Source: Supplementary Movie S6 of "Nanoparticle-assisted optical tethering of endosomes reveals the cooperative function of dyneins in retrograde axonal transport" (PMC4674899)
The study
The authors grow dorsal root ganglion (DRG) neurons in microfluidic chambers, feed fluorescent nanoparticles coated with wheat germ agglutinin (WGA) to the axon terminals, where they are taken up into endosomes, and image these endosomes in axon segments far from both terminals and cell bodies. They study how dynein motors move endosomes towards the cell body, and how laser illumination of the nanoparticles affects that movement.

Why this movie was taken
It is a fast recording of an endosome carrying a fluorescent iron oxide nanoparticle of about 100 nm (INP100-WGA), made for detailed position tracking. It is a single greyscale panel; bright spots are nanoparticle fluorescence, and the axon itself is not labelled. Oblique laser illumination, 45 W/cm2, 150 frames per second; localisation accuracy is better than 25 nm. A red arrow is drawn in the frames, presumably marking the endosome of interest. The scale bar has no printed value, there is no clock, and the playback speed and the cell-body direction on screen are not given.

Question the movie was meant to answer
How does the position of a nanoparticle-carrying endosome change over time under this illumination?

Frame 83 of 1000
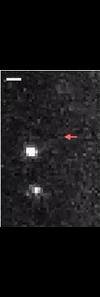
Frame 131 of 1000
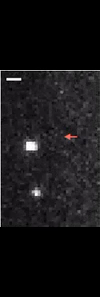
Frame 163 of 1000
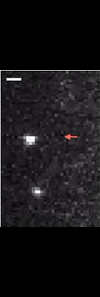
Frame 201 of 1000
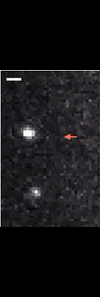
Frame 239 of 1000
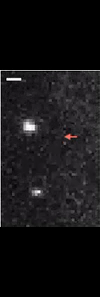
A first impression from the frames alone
Sawtooth transport: slow motor-speed pulls one way, release-like snaps the other way. Seen: the endosome moves away from its neighbour at about 1-2.7 scale bars per second, often stalls, then returns by about 0.4 to 1.8 bars, much of it within one or two 13 ms steps. Examples are frames 79-83, 281-287, 447-457, 607-611, 835-856 and 997-999. All fast events point the same way, and the neighbour barely follows. Known: dynein and kinesin in axons move at up to a few µm/s. Inference: if the bar is about 1 µm, the snaps are too fast for motor stepping. They look like elastic recoil after the motors lose their hold, or a bent microtubule springing back. The background mentions neither recoil nor a tether.

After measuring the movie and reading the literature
Endosome pulls slowly, then snaps back on tether
In this movie one nanoparticle-filled endosome in an axon is pulled slowly, stalls, and eight times snaps back faster than motors normally move, which is the elastic-tether recoil that the source paper describes and plots from this same movie.

The first reader saw a bright endosome creep away from a fainter one, stall, and snap back, and guessed that elastic recoil followed motor release. The motion is there. The explanation fits, and both are the central result of the source paper.

This movie alone cannot test the cause. It has no dynein inhibition, no labelled microtubule and no force measurement, and the speeds use the paper's own calibration.

I tracked both spots in the 500 kept frames. One endosome makes eight snaps, all eight toward the neighbour. The largest step is 16.5 pixels back, against 1.6 pixels the other way. My trace matches turning points read from Fig. 3c (r = 0.9997, 0.056 um per pixel), with runs at 0.38-1.13 um/s. The fastest sampled step in each snap is 7.0-36.7 um/s, in eight of eight above the paper's 5 um/s top run speed. For three of the eight the margin is modest, at 7-9 um/s.

Two details need correcting. The file appears to hold every second camera frame, so the reader's times are about twofold too short. And the neighbour shifts slightly the same way in seven of seven separate testable events (p = 0.002). It does not scale with snap size, did not show in the one frame after the last snap, and without a fixed object drift is not excluded.

The sawtooth repeats in two of five other movies opened, S3 and S5, one endosome each. Large steps there were 10 against 0 and 18 against 0, though looser criteria gave mixed counts (23 against 11 in S5; 15 against 8 in S3 with a cruder tracker). Movies S1, S2 and S7 look like runs and pauses, but my automatic detector failed on the main movie, so absence there is not established.

The paper says that dyneins stretch an elastic tether, stall and detach, and that the endosome recoils at up to 100 um/s. Fig. 3c and Fig. S2 plot this endosome, covering six of the eight snaps. Figs 4-6, S3 and S5 extend it to a population and to other particles. The authors leave the tether's nature open. The nearest other paper that I opened, PMC5954897, shows stalls and release of phagosomes against an optical trap.

Verdict: real, and the reading is supported, mainly by the authors' data. Nothing about the snaps is new. The neighbour's small shift is a weak leftover lead.

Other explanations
1. Dropped frames or splice: under 2%. The file is subsampled twofold, but the full-rate plots in Fig. 3c and S2e resolve the returns in several points, and the neighbour does not jump equally.
2. Stage or whole-axon jerk as cause of the snaps: under 2% for the large ones. Neighbour 0.02-0.14 um against up to 1.36 um. At 675 the neighbour moved 0.14 against 0.25 um, and at frames 1-3 both moved over 3 px, so common motion may contribute there.
3. Kinesin-driven return: about 2% overall; least excluded for the three slow snaps of 7-9 um/s, since the authors themselves say anterograde reversals can be comparable to 6 um/s at 37 C.
4. Bent microtubule or other shared elastic element springing back, instead of a link on the endosome: about 5-10% as part of the spring. Not testable without a microtubule label. The authors argue for a microtubule-centred tether from recoil parallel to the track.

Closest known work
PMC4674899 (source, opened): same endosome, same trace, same explanation; nothing is left as new about the snaps. PMC5954897 (opened, matching passages only): phagosomes stall and release against an optical trap, purified and in macrophages; same stall-and-release logic, but an external trap on larger cargo instead of a tether in an axon. PMC13507173 (not opened): dynein teams on large phagosomes. PMC13015778 (not opened): cargo moving with microtubules, relevant only to the neighbour's shift. The source cites rare similar jumps of melanosomes, QD-EGF and QD-NGF endosomes (not opened).

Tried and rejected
Duplicate frames: none among kept frames. Opposite-direction fast steps: none above about 1.6 px. Tracker crosstalk for the neighbour shift: unlikely, spots 47-70 px apart, window 23 px. Neighbour coupling outside snaps: weak, r = 0.16-0.55 depending on window, not claimed. Automatic snap detector for the control movies: failed its positive control, discarded. Lateral deviation of about 0.06 um in my track is larger than the authors' 27 nm for another endosome, so I make no claim from it.

